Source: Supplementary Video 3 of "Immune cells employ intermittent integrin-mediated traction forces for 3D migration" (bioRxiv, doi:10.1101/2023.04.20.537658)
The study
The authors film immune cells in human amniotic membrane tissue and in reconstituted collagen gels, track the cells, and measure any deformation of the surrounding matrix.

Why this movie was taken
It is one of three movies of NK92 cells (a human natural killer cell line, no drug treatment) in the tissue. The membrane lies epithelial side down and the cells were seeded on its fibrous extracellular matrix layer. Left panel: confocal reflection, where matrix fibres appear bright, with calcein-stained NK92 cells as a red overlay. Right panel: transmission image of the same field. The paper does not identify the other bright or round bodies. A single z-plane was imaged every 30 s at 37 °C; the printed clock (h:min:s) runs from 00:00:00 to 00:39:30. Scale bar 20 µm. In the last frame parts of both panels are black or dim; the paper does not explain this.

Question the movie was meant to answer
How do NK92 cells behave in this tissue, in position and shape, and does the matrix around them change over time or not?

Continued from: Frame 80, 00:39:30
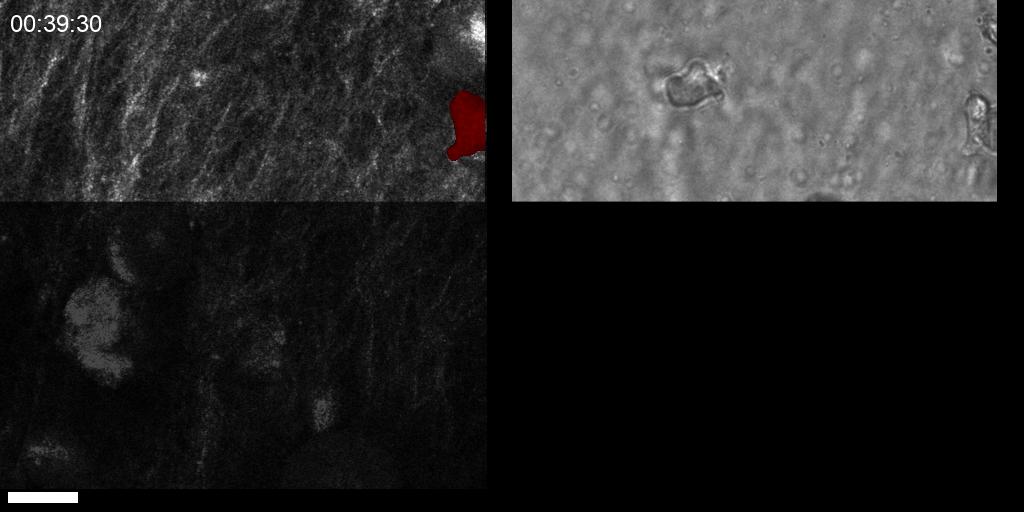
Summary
NK92 cells in amniotic stroma move by cycling their shape: protrusions compete, one briefly wins, and the body and rear follow, probably through actin growth and myosin contraction. Much of this leaves the fibres unmoved, as expected of amoeboid immune cells, many of which can move through tissue without integrins (PMC10232366). But at intervals a cell pulls fibres toward itself by about 1–2 µm for a minute or a few, and most of that displacement then recoils.

The central cell pulled at 0:00–1:30, then reshaped with little headway until about 18:30. It kept one axis to 23:30, turned sideways by 27:30 and switched fronts again at 38:00–39:00, ending about 25 µm from its start. The upper cell stayed local.

A newcomer entered at 7:00–7:30 and stayed with the rounded cell for about eight minutes, displacing it. It pulled on the matrix at 19:30–22:30 and most strongly at 24:00–27:00; when the fibres sprang back it sped up from about 2 to 4.5 µm/min, ending some 30 µm from the rounded cell's side, beside the upper cell. A motile cell first taken as unstained, but probably a dim NK92, moved in bursts without detectable pulling.

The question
Cell behaviour is clear: most NK92 cells change shape within minutes and travel intermittently, while one stays mostly rounded (compare 00:00, 11:00, 23:30 and 32:30).

The matrix does change, but transiently. Fibres converge on the central cell at 0:00–1:30, on the newcomer at 24:00–27:00, and on the newcomer and upper cell at 32:30–34:30 and again from 36:30, with a smaller shift beside the rounded cell at 7:30–9:30. These shifts exceed the drift seen away from cells and mostly reverse. During other spells, including fast movement, none is detectable. A companion movie of a single NK92 cell shows the same kind of inward pull.

Lasting deformation is not shown. Some round bodies and a fibre bundle below the central cell look clearer with time, probably from slow focus change, which limits comparison of start and end. One plane misses axial strain, displacement is not force, and no drug here tests myosin or adhesion. The incomplete 39:30 frame cannot test the lower field.

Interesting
The newcomer pulls while nearly stalled, then moves faster once the fibres recoil. It may contract to free a stuck rear or to drag its nucleus through a gap; I am confident of the order, not the cause, and it is one cell. A nuclear dye with myosin inhibition or integrin blocking, in collagen of varied pore size, would separate these.

The rounded NK92 cell retains calcein and ruffles but never polarises. It is displaced by 5–9 µm during contact, recoils about 3 µm within 30 s when the newcomer detaches at 17:00, and after the 24:00–29:00 pull and release lies within about 1.5 µm of its start. It seems held in an elastic pocket; whether it is trapped, in another cell-cycle state or poorly motile I cannot choose. Cell-cycle reporters and local laser opening of the matrix would help.

The dim motile cell moves vigorously yet ends about 10 µm from its start, which could be local searching or confinement by pores; longer 3D tracking would test it. A lower unstained body carries a strong reflection as it glides, mostly by 16:00. It could be a resident macrophage with ingested material or an unlabelled NK92; CD14 and CD56 staining, alongside unseeded membrane, would tell.

